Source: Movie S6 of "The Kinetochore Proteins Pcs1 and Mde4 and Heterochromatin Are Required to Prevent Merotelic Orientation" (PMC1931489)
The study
The authors study how fission yeast (Schizosaccharomyces pombe) kinetochores, each of which binds several microtubules, attach to the mitotic spindle. They examine the kinetochore protein Pcs1, a protein that co-purifies with it (Mde4), and centromeric heterochromatin, comparing wild-type cells with deletion mutants.

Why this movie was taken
It belongs to a set of live recordings of wild-type, clr4Δ (defective heterochromatin) and pcs1Δ cells, made to complement images of fixed cells. Here the cells are pcs1Δ (the pcs1 gene is deleted). They express Nuf2-GFP, a GFP-tagged kinetochore protein, so bright spots report kinetochores. DNA, microtubules and spindle poles are not separately labelled. There is one greyscale panel of 256 by 195 pixels, with 52 frames. No clock or scale bar is visible in the first and last frames, and the frame interval and pixel size are not given in the text available.

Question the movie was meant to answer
In a living cell without Pcs1, how do the position, shape and number of the kinetochore signals change over time during mitosis?

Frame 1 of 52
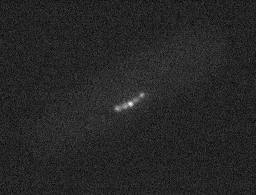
This is a fission yeast cell in mitosis, seen through Nuf2-GFP, a subunit of the Ndc80 complex that couples kinetochores to microtubule ends. The cell has three chromosomes, so after replication it has six sister kinetochores, and each binds about two to four microtubules. In interphase, centromeres cluster beside the spindle pole body. In mitosis they are released and captured by a spindle inside the intact nucleus. Normally, all the microtubule sites on one kinetochore face the same pole, so sisters part cleanly at anaphase. Pcs1 and Mde4 have been proposed to clamp these sites together. Without Pcs1, one kinetochore might bind microtubules from both poles (merotely), and would then be stretched or left behind.

The kinetochores have already left a single cluster and are strung along a short, slightly bowed line that follows the cell's long axis, which is faintly outlined by cytoplasmic haze. A spot lies at each end, the brightest lies between them, and dimmer signal fills the gaps. This fits kinetochores spread along a short spindle, probably before or around anaphase onset. The brightest spot may be several overlapping kinetochores, and the dim signal could be stretched ones or ones blurred by movement. With poles and microtubules unlabelled, one frame cannot show merotely.

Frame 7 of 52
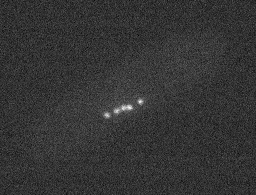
The kinetochores are moving back and forth along the spindle axis without yet separating into two polar groups, which probably means the cell is still before anaphase A. Spots merge and part from frame to frame, and the span they cover first shortens by about a fifth, then lengthens, ending about a third longer than at the start. That is only somewhat beyond the earlier swings, so it does not establish spindle elongation. In wild-type fission yeast, kinetochores also oscillate in metaphase (PMC4631777), as their microtubules grow and shrink against centromere cohesion, so this movement alone is not a pcs1Δ defect.

One kinetochore signal stays at one end of the row, apart from the rest for most of the interval, while the others regroup. Five spots are now resolved, two of them touching, close to the six sister kinetochores expected; one may hide an overlapping pair. The dim stretches between spots came and went, so lasting stretching of a kinetochore is less likely here, though brief stretching or motion blur remains possible. Merotely is still untested until the sisters are pulled apart.

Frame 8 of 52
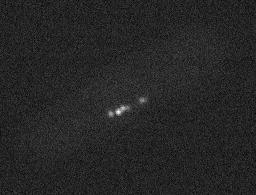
The kinetochores are still shuttling along the spindle without dividing into two polar groups, so anaphase A has not visibly begun. In one frame interval, the kinetochore at one end moves inward toward its neighbours, while the one at the other end shifts slightly outward and its gap to the rest widens by about a third. The whole row keeps nearly the same length, so this is rearrangement along the spindle rather than spindle elongation.

Microtubules growing and shrinking at individual kinetochores probably drive these shifts. The second signal in the closer group is now clearly the brightest, most likely because two kinetochores overlap there, and its far neighbour has faded, perhaps by merging or leaving focus. The isolated signal looks dimmer and broader, which could be defocus, motion or two close kinetochores. A 4:1 arrangement of visible spots is therefore not evidence of missegregation, and nothing yet shows a kinetochore pulled from both poles.

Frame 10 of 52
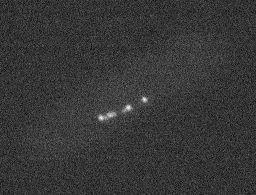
The kinetochores spread farther along the spindle and the middle of the row opens, leaving a looser group toward each pole. The row becomes nearly 40% longer, mostly in the first step. About four-fifths of this comes from the end opposite the isolated kinetochore, which hardly moves. That one-sidedness suggests kinetochores moving poleward or coming into focus, perhaps on a slowly lengthening spindle, rather than simple spindle elongation.

Midway, six spots are briefly resolved, matching six sister kinetochores and supporting the idea that earlier bright spots hid overlapping ones. The bright central pair then gives way to a gap, with an elongated signal on one side and a tailed spot on the other. Sisters may be starting to part, but kinetochores remain scattered between the ends, so anaphase A is not established. The elongated signals could be merotelic kinetochores pulled from both poles, or simply overlapping neighbours or motion blur; only persistence would favour stretching.

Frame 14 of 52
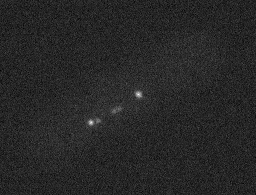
The kinetochores now separate toward the two spindle ends, so anaphase A has probably begun, but some kinetochore material stays behind in the middle. At the formerly isolated end, the bright neighbour dims and moves outward until only one compact spot remains, most likely several kinetochores gathered at that pole. At the other end, a bright spot keeps a fainter companion slightly inward, perhaps a late-arriving kinetochore. The distance between the end spots grows steadily, by about 17%, consistent with a lengthening spindle.

Several faint signals briefly string between the groups, then resolve into one dim, elongated patch along the spindle axis that persists through the last two frames. This is the best evidence so far for a lagging kinetochore. Merotely would explain it: opposing pulls would hold one kinetochore centrally and spread its Nuf2-GFP along the axis. Two faint kinetochores side by side or out of focus, or an unseparated sister pair, could look similar, and the microtubules are unseen.

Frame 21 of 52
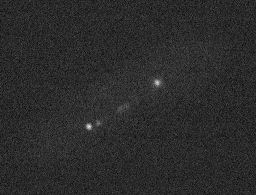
The spindle is elongating, probably in anaphase B, while some kinetochore material fails to reach the poles. The end spots, most likely clustered kinetochores at each pole, move apart by about 47% at a nearly steady rate, as expected when motors slide overlapping midzone microtubules.

The dim elongated signal stays close to halfway between them throughout, so focus flicker or a brief delay no longer explains it well. It resolves into two unequal lobes, then blurs together and fades. Their spacing widens by about a third at most and ends about a fifth wider than it began, less than the spindle lengthens. A merotelic kinetochore would behave this way: its clusters of microtubule sites are drawn apart, while the microtubules to each pole probably lengthen under roughly balanced pulls. Both lobes together hold about a sixth of all the Nuf2-GFP, the share expected of one kinetochore out of six. Two lagging kinetochores, perhaps sisters, therefore fit less well, unless part of their signal is out of focus.

The inner companion, which I called possibly late-arriving, has not caught up: its gap to the end spot widens by about a third. It too may be merotelic, with more microtubules from the nearer pole.

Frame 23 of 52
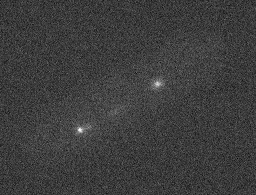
The spindle keeps elongating while the lagging kinetochore material stays caught between the poles. The polar kinetochore clusters move apart by about 11%, in two similar steps, which fits continued anaphase B sliding.

The central signal remains near mid-spindle. It first keeps its two weak lobes, then becomes a fainter streak, perhaps somewhat longer, along the spindle axis. Opposing microtubules may be spreading the attachment sites of one merotelic kinetochore farther apart, as expected if Pcs1 normally clamps them together. Two lagging kinetochores drifting apart remain possible. The raised background noise suggests that bleaching or contrast scaling contributes to the fading, so it does not show loss of Nuf2.

The companion near one pole now travels outward with that pole, and its gap stays nearly constant instead of widening as before. Its attachment to the near pole therefore probably dominates. The faint trail joining it to the polar cluster could be a stretched kinetochore or just blur. It has not fallen farther behind, so merotely there is less certain than at mid-spindle.

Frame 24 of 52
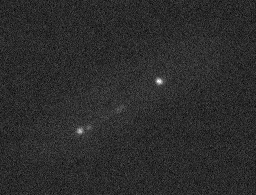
The spindle lengthens slightly more, and the lagging kinetochore material still does not join either pole. The polar clusters sit about 3–4% farther apart, a small step consistent with continuing anaphase B.

Near mid-spindle, the broad streak gives way to a shorter, better-defined patch, still elongated along the spindle axis. A barely visible trail runs from it toward the pole with the companion. One merotelic kinetochore could look like this if most of its Nuf2 stays together while a smaller set of attachment sites is drawn out. Two unequal lagging kinetochores, or noise in the trail, remain possible. The sharper patch means the possible extra stretching I noted last time may have been partly defocus or motion.

The companion is now a distinct dim spot, with its gap to the polar cluster unchanged. The earlier link between them was therefore probably blur, and the companion looks more like a separate kinetochore held short of that pole than a stretched one.

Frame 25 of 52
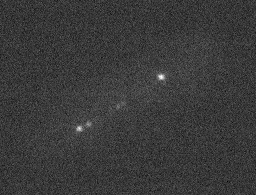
The spindle is still elongating in what is probably anaphase B, and the lagging kinetochore material again resolves into two parts instead of segregating. The polar kinetochore clusters move another 3–4% apart, matching the previous step, while the central signal stays almost exactly halfway between them, so its links to the two poles probably lengthen about equally.

That central patch now shows two faint lobes along the spindle axis, the slightly stronger one nearer the pole with the companion. Their return fits one merotelic kinetochore whose microtubule sites, unclamped without Pcs1, are pulled toward opposite poles. The lobes lie no farther apart than when this signal was first resolved, although the spindle is now much longer, so the microtubules rather than the kinetochore take up nearly all the lengthening. Two lagging kinetochores remain possible but fit less well, because both lobes together still hold no more than about one kinetochore's share of Nuf2. The trail I noted last time is no longer clear, so it is weak evidence for a drawn-out set of attachment sites.

The companion is brighter and more compact, probably through better focus, and remains separate from its polar cluster. The gap is at most slightly wider, so this kinetochore is still not being drawn in to the pole.

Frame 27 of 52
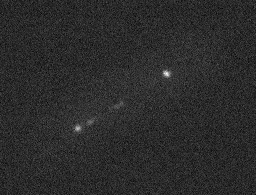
The companion kinetochore is falling behind its pole again and appears to be stretching, as expected if microtubules from the opposite pole also hold it. Its gap to the polar cluster widens by about a third over two steps, while its compact spot dims and draws out along the spindle axis with a faint tail toward mid-spindle. This weakens my earlier reading of a separate, unstretched kinetochore: merotely, with the near pole favoured, now fits better.

The spindle keeps elongating, with the polar clusters about 8% farther apart in two similar steps. The mid-spindle kinetochore material changes from two lobes to a longer faint streak, whose centre is now slightly nearer the companion's pole. Opposing pulls probably spread its unclamped attachment sites. The polar clusters stay compact, so blur alone is a poor explanation for both elongated signals, although defocus may contribute to the dimming and two kinetochores could still overlap in each.

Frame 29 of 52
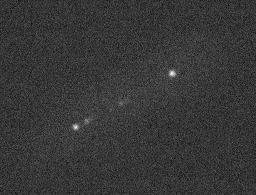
The spindle keeps elongating steadily, still as expected for anaphase B. The polar kinetochore clusters separate by about 6% in two equal steps, while the lagging material near mid-spindle joins neither pole.

That material becomes fainter and more broken up. One small spot has a weak extension toward the far pole, and a barely visible speck lies on the companion's side in both new frames, farther from the spot in the second. If the speck is real, Nuf2 is probably being spread over a longer stretch as opposing microtubules pull unclamped attachment sites apart. Two lagging kinetochores could look the same, and the speck is close to the noise.

The companion stops falling behind: its gap to its pole shrinks by about a tenth and then holds, and its signal is shorter with only a slight tail. The widening and stretching I noted last time therefore partly reversed, making the case for merotely there less secure, although fluctuating microtubule pulls could also do this.

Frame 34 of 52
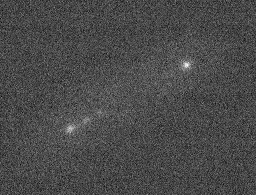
The lagging kinetochore material loses its balance between the poles and moves toward the companion's pole, while anaphase B continues. The polar clusters separate by about 20% in nearly even steps, but the lagging signal goes from almost mid-spindle to about a quarter of the way along, with its largest jump about halfway through the interval. Its microtubules from the near pole probably shorten, while those from the far pole lengthen, detach or break. This fits a merotelic kinetochore giving way to the stronger side, though a monopolarly attached laggard could move the same way. It draws out briefly, then becomes a small spot close to the noise. No signal remains behind to show it being torn in two.

In the same step as that jump the companion begins to fall behind again, and over two steps its gap to its pole widens to about 40% more than at the start, then holds, so the recent pause was temporary. Continued attachment to the far pole could restrain it. The two laggards thus close on each other, which could mean they are linked or simply reflect independent changes in their microtubules. The cluster at this pole dims and broadens, probably partly from defocus. Both laggards now lie in the same half of the spindle, which risks unequal segregation if they stay there.

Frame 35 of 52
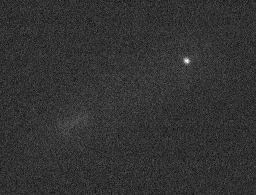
The kinetochores at the companion's pole have most likely left the focal plane rather than lost Nuf2. In a single interval their three spots dissolve into one broad haze, still drawn out along the spindle axis and lying over roughly where the polar cluster and both laggards were. Meanwhile the opposite polar cluster becomes tighter and stands out more strongly, so bleaching or kinetochore disassembly is a poor explanation. The long spindle has probably tilted, or the focus has shifted, so that one pole is now sharp and the other is not. The darker background probably reflects display scaling to the brighter cluster.

The sharp cluster moves slightly, more sideways than along the spindle axis, which suits a small pivot of the spindle, although sample drift could do the same. Elongation cannot be measured with one end blurred. Nor can this frame show whether the laggards have joined their pole: merging of the signals here is not evidence of rescue, and no kinetochore signal is visible at mid-spindle.

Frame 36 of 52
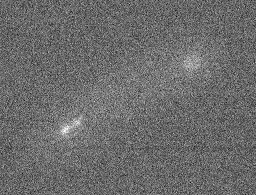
The kinetochores at the companion's pole still carry Nuf2 and still have not gathered into one compact cluster. They reappear as a bright spot at the pole, joined to a slightly weaker lobe about a tenth of the spindle length inward, with a faint tail toward mid-spindle. Meanwhile the opposite cluster blurs into a haze. This reciprocal swap supports a tilted spindle whose two poles lie at different depths, with focus moving between them, rather than kinetochore disassembly.

The inner lobe is probably a laggard still held short of its pole, perhaps because some microtubules from the far pole still restrain it. It could be the companion, the former mid-spindle laggard or both overlapping. No distinct signal remains where the latter was last seen, about a quarter of the way along, so it may have moved poleward, or be out of focus or lost in noise. The nearly continuous signal could be one stretched kinetochore or neighbours in a row. The centre of the far haze is still well defined, and the poles lie about 8% farther apart than two frames earlier, so anaphase B is continuing.

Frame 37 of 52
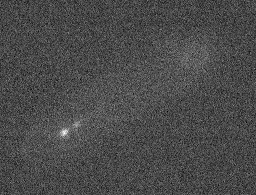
The laggard at the companion's pole is still held short of the polar cluster and now looks like a distinct kinetochore rather than part of one continuous stretched one. The polar cluster tightens into a compact bright spot, and a clear dip separates it from a much weaker inner spot. The gap between them is essentially unchanged, still about a tenth of the spindle length, so the laggard is neither reeled in nor falling farther behind over this interval. Its microtubules to the near pole probably hold a steady length, perhaps because a weaker attachment to the far pole opposes them.

A very faint trail runs from this laggard toward mid-spindle. It could be Nuf2 on drawn-out attachment sites or the former mid-spindle laggard, but it is close to the noise. The opposite cluster spreads into an even broader, weaker haze while this pole sharpens, which again fits poles at different depths rather than kinetochore loss, and leaves spindle elongation unmeasurable here.

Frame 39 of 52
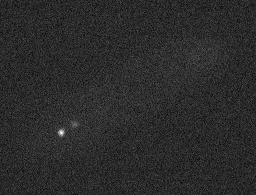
The laggard is carried outward with its pole but still does not join it. The polar cluster shifts away from mid-spindle in two small steps, about 2% of the spindle length in all. The laggard follows, and their gap stays constant or widens by less than a tenth. Its microtubules to the near pole therefore probably keep a nearly steady length. A weaker hold from the far pole could prevent final poleward movement, although an attachment that has simply stopped shortening would look the same.

The opposite cluster's haze also shifts outward, which favours continued anaphase B over whole-cell drift, but its centre is too blurred to give a rate over two steps.

The laggard is now a rounder, isolated dim spot, and the faint trail toward mid-spindle is no longer visible. That weakens the case for drawn-out Nuf2 there, though a weak signal out of focus could be missed. The former mid-spindle laggard is still not separately identifiable.

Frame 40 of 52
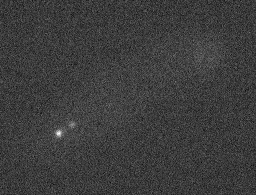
The spindle probably continues anaphase B, with the laggard carried along by its pole. The polar cluster moves outward by about 1.5% of the spindle length, somewhat faster than in the last steps, and the laggard makes the same move, so the gap between them does not change. The laggard's link to the near pole therefore neither shortens nor gives way over this interval. The opposite cluster's haze also seems to shift outward, which favours elongation over whole-cell drift, but it is too blurred to measure over a single step.

A very faint patch now appears on the line between the poles, about a third of the way from the laggard's pole. It could be the former mid-spindle laggard, still unsegregated and dimmed by defocus, which would argue against its having joined the polar cluster or the remaining laggard. It is barely above the noise and present in only one frame, so it needs to persist before it counts as a kinetochore.

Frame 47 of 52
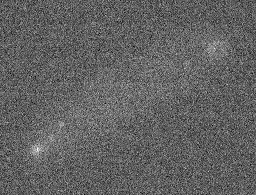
The spindle is still elongating in anaphase B, and kinetochore material is still trailing behind one pole. The polar clusters move apart by a little under a quarter, slowing at most in the last step. Both move outward, which rules out whole-cell drift alone, although the blurred far cluster limits precision.

The laggard first draws out into a short streak, then becomes a weak spot whose gap to its pole changes little. A second faint signal emerges just on its mid-spindle side and can be followed through the last five frames as it moves away. Its gap to the polar cluster grows to about twice the laggard's, then holds. Far-pole microtubules may be drawing some unclamped Nuf2-bearing attachment sites out of one merotelic kinetochore, and starting beside the laggard suits that. The laggard, however, dims little relative to its cluster as the second signal appears, so this could also be the former mid-spindle laggard, previously overlapping or out of focus. The laggard I treated as one kinetochore may have been two. The patch I noted a third of the way along does not persist clearly and should not count.

At the end, the near cluster dims and broadens as the far one tightens, again probably through focus.

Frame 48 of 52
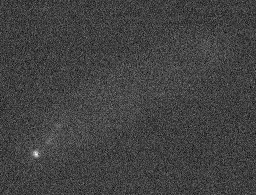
The kinetochore material trailing behind one pole still does not join the polar cluster, although that cluster tightens into a compact bright spot. The cluster and the two faint signals behind it all shift outward by roughly 1–2% of the spindle length, and the gaps between them stay the same within a few percent. Their links to the near pole therefore probably hold their length while the pole carries them along.

The second, more distant signal has now lasted six frames and moves with its pole, so it is unlikely to be noise. The nearer laggard looks slightly drawn out toward it, which could mean one merotelic kinetochore with its attachment sites pulled apart, or two laggards in a row. The row also turns slightly farther from the straight line between the poles, perhaps because this end of the long spindle bends or pivots. The opposite cluster blurs to a barely visible haze as this one sharpens, again probably through focus, so elongation cannot be measured here.

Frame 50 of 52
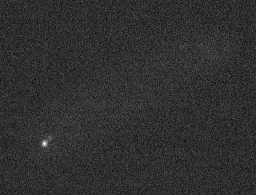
The trailing kinetochore is finally closing on its polar cluster, mainly because the cluster moves back toward it. The cluster reverses its outward movement and shifts inward by roughly 7% of the spindle length, faster in the second step, while the laggard moves only slightly. Their gap falls by about a quarter, then to less than half its starting length, though a dip still separates them.

The spindle has probably stopped elongating and may be disassembling: in fission yeast, anaphase B ends with spindle breakdown, and the separated nuclei can then drift back. Loss of far-pole microtubules would also release a merotelic kinetochore, letting its near-pole link shorten. The cell's cytoplasmic outline stays in place, so whole-cell drift does not explain the reversal, but bending or tilting at this end could contribute. The opposite cluster is too hazy to show whether it recoils too.

The second, more distant signal disappears within the first step. It may have merged with the laggard or left focus, so its segregation remains unknown.

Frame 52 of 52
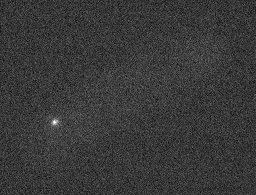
The separated kinetochores are probably recoiling after spindle breakdown, and the last resolved laggard finally joins its polar cluster or becomes indistinguishable from it. The cluster travels another 10% or so of the spindle length inward over two steps, with a marked sideways component, as expected if a rigid spindle no longer holds the nuclei apart. In the first step the laggard moves with the cluster and their gap barely changes; in the second, one compact spot remains. Release from far-pole microtubules would let the near-pole link shorten and return this kinetochore to the spindle pole body, where centromeres cluster in interphase. Overlap along the line of sight or a dimmed laggard could look the same.

The cell outline again stays in place, so the cluster moves within the cell rather than with it. The far cluster's haze moves little, if at all, but is too faint to show whether that end recoils too. The former mid-spindle laggard's fate remains unknown, so equal segregation cannot be claimed. The movie shows prolonged lagging and intermittent elongation of kinetochore signals without Pcs1, consistent with merotely but not proof of it.

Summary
Nuf2 marks kinetochores, which couple chromosomes to spindle microtubules. With no known frame interval, times are frame numbers. In frames 1–10, the kinetochores shuttle along a short spindle, with up to six spots resolved, matching the six sisters expected. From about frame 14 they gather into two polar clusters, probably through anaphase A. The spindle then elongates, probably in anaphase B: the end spots are about four times farther apart at frame 29 than at frame 1, and about seven and a half times at frame 47, with little sign of slowing until the end.

Two signals lag. One stays near mid-spindle, intermittently elongated or two-lobed, until it moves toward one pole between frames 29 and 34. The other remains just short of that same pole. From frame 35, one cluster is usually out of focus, limiting later measurements. Two faint signals trail the nearer pole in frames 43–48. The cluster then moves inward within a stationary cell, probably after spindle breakdown, and by frame 52 only one compact spot remains there. The mid-spindle laggard's fate is unresolved.

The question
The movie answers partly. Position is clearest: without Pcs1, most signals gather at the poles, but others lag near mid-spindle (frames 14–29) and behind one pole (frames 14–51). Shape changes too: the central signal elongates, splits into lobes and blurs, while the polar clusters stay compact when in focus. Number falls from up to six resolved spots to two polar spots plus one or two laggards, largely through clustering. In frames 14–31 about a third of the Nuf2 lies between the polar clusters. The central signal holds about a sixth, which suits one kinetochore rather than two if all carry similar amounts and are in focus.

In the study's wild-type movie, scattered kinetochores become two compact spots within one frame interval, and at most about 8% of the signal then lies between them. A second pcs1Δ cell shows a compact laggard that reaches a pole while the spindle is still elongating. So lagging is absent from that control, but stretching is not constant in the mutant. This behaviour fits merotely; unlabelled microtubules and faint signals leave it unproven here, and so few cells cannot establish frequency. Pcs1 and Mde4 may crosslink microtubule sites directly or act by recruiting condensin (PMC6823300); this movie cannot separate the two.

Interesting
First, the laggards roughly keep their fractional positions as the spindle grows: the central one near 47–49% in frames 21 and 29, the companion near 12%. The central lobes are also no farther apart at frame 29 than around frame 16, so microtubules take up nearly all the lengthening. The ratio of microtubules to each pole may set position. Confidence is moderate, because the companion's gap fluctuates. Label tubulin and poles and sever one side with a laser; laser microsurgery was later reported to support merotely in cells lacking Pcs1 (Rumpf 2010, cited in PMC6823300).

Second, the central laggard jumps toward one pole between frames 31 and 32, in the same step as the companion starts to fall farther behind that pole. A far-side attachment may have failed, or the two may be linked. The movements are fairly secure; their cause is not. Tag a single centromere together with Nuf2 and image in three dimensions.

Third, the last resolved laggard closes on its cluster only as that cluster moves inward (frames 48–52). Spindle breakdown may release opposing microtubules and allow late correction. Whole-cell drift is excluded, but confidence is low, since tilt or overlap could mimic joining. Image tubulin and volumes through mitotic exit, and dissolve microtubules in late anaphase.

